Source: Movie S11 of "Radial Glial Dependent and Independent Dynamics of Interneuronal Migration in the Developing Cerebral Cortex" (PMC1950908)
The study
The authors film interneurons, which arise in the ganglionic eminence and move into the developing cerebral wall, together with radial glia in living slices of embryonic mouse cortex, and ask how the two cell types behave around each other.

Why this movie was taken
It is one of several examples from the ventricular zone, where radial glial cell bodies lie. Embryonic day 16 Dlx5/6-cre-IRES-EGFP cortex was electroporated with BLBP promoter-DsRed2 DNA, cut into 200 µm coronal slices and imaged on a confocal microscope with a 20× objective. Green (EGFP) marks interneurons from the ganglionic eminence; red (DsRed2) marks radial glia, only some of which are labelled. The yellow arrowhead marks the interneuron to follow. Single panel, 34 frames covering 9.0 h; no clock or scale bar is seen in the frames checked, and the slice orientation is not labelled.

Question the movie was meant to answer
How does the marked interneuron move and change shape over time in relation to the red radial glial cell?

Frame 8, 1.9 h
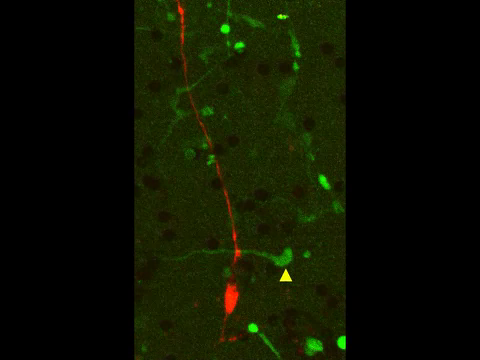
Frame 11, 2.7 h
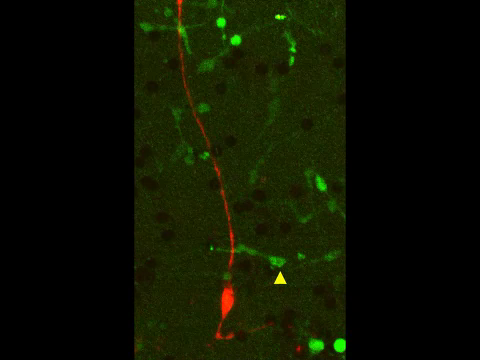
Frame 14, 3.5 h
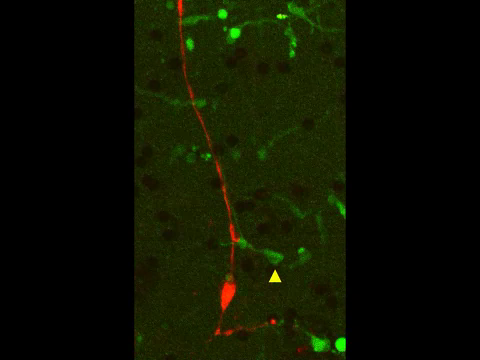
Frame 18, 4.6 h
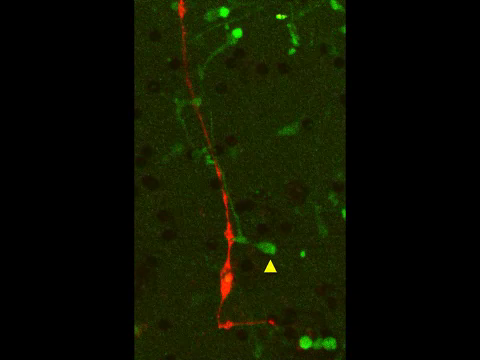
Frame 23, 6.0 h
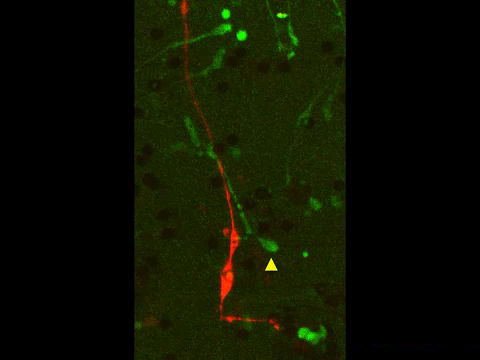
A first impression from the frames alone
Tangential leading process is replaced by a pial-directed branch that starts at the glial crossing. Seen in frames: the distal process beyond the fibre thins from 2.2 to 2.5 h, a swelling settles against the fibre by 3.3 h, a branch runs from it beside the fibre toward the pia by 3.5 h, and the old strand is lost after 4.1 h. By 6.0 h the base of the branch has shifted pialward, giving a straighter route from the soma. Known: interneurons often change heading by selecting one of several leading branches. Inference: the glial surface may stabilise the radial branch, so it would act as a turning point and not just as a substrate or obstacle. Caveats: the process had crossed the fibre for more than two hours before turning, and another interneuron turns with no labelled glia nearby.

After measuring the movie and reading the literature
Migrating neuron swaps its front process beside glia
In the one cell followed, a migrating brain neuron pulls back its sideways front process and replaces it with one pointing to the brain surface, starting next to a labelled glial fibre, but its cell body hardly moves afterwards and whether the fibre causes the turn is untested.

What cannot be answered comes first. Whether the glial fibre causes the turn is untested: the movie has one labelled fibre, no perturbation and no depth data, and the authors chose it.

What is seen, in one cell of one, is a real exchange of leading processes. For 2.2 h a long tangential process crosses the red fibre and runs far beyond it. Between 2.2 and 2.5 h its distal part collapses. A swelling then forms on the soma side of the fibre, and at 3.0 h a thin pial-directed branch is visible from it, half an hour earlier than first reported. At frames 12-13 this rests on the picture, since contrast barely exceeds controls and blurred bodies gave similar values earlier; from frame 14 the contrast beats all four controls. The stub beyond the fibre is gone by about 4.1-4.4 h, and a tether to the fibre lasts until about 6.0-6.5 h. Drift is at most 2 px, and red does not leak into green.

The collapse precedes the visible branch, which suggests sprouting after collapse, but about 80 px of branch appear in one interval, so an earlier faint or out-of-focus stage remains possible. The soma slows by 1.4 h, before the collapse, creeps until about 4.4 h, and is then within about 3 px until 8.7 h. The legend says the cell begins to climb along the glial process; only the process is pial-directed here.

For a glial role: the branch starts 5-10 px from the fibre, its distal part stays 2-6 px away, and a tether persists. In 2 of 3 comparable movies the cell also turns at labelled glia. Against it: the crossing lasted over two hours without a turn, the base moves from 5 to 17 px away while the branch survives, and the third cell turns back. None of five movies resolves the branch sequence; S21 has no glial label.

The nearest paper is the source itself, which reports and plots turning at glial contact, and concedes for endfeet that glia may be simple obstacles. Branch collapse with another branch stabilised or sprouting is known steering. What remains new is the order of events in one cell and the correction about the soma.

A fibre swelling beside the tether is a weak lead: it matches the crossing in 7 of 7 early and 10 of 10 later frames, but fails at frames 10 and 13, and similar swellings form without a tether.

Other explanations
(a) The labelled fibre starts or stabilises the turn; about 0.25. For: closeness at frames 11-14, the lasting tether, the distal branch 2-6 px from the fibre, and turns in 2 of 3 comparable movies. Against: over 2 h of crossing without a turn; the base moves from 5 to 17 px while the branch persists; the soma does not climb; S12 turns back; unlabelled glia are dense in the VZ (established anatomy). Cause untested.
(b) The branch existed earlier but was faint or out of focus; about 0.25, compatible with the others. For: about 80 px appear within 16 min, without growth from the base. Against: path contrast at f10-11 is at control level, and the swelling bearing it is new.
(c) The branch belongs to another cell; about 0.05. For: a blurred green body passes along the fibre in frames 6-9 and other cells cross near y 150-170. Against: it is continuous with the swelling from frame 12 on.
(d) Bleed-through or registration error; under 0.02.
(e) Photodamage or slice decline stalls the soma; about 0.15, compatible with the others. For: the process looks beaded in frames 21-30. Against: other interneurons keep moving.

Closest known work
Nearest, PMC1950908 (opened; source): the same cell, stated as a trajectory change at glial contact. Left as new: the order of collapse, branch and withdrawal in 1 cell, and the correction that the soma does not climb.
PMC4396449 (opened, passages; review): reports from Martini et al. 2009 that a branch collapses while another is stabilised, and that a new process sprouts in an Nrg-1 gradient. Same steering mode; no glial fibre as branch site in the passages read. Martini et al. itself was not opened.
PMC7642122 (opened, passages): growth-cone splits, interstitial side branches and swellings in MGE interneurons. It excludes side branches that become the leading process; no glia in the passages returned.
PMC11412908 (opened, passages): PAK3 activity and the tangential-to-radial switch; cell-intrinsic control, in deep layers and cortical plate.
A connexin-43 requirement is remembered only; the search returned no such paper.

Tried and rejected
Phase correlation for drift failed on a library argument; replaced by block matching. Bleed-through tested and rejected. The blurred body of frames 6-9 as an early sprout: it is broad and moves along the fibre, and is gone before frame 12, so not counted. No extension speed is given: tip growth is not resolved and there is no scale. My first wording that the soma moved steadily until 4.4 h was wrong: it slows by 1.4 h. A chance test against glial positions and a causal test cannot be run with one labelled fibre and no perturbation. Searches found no paper on branch initiation at a glial contact or glial swelling at such contacts, within open papers' titles and abstracts only.

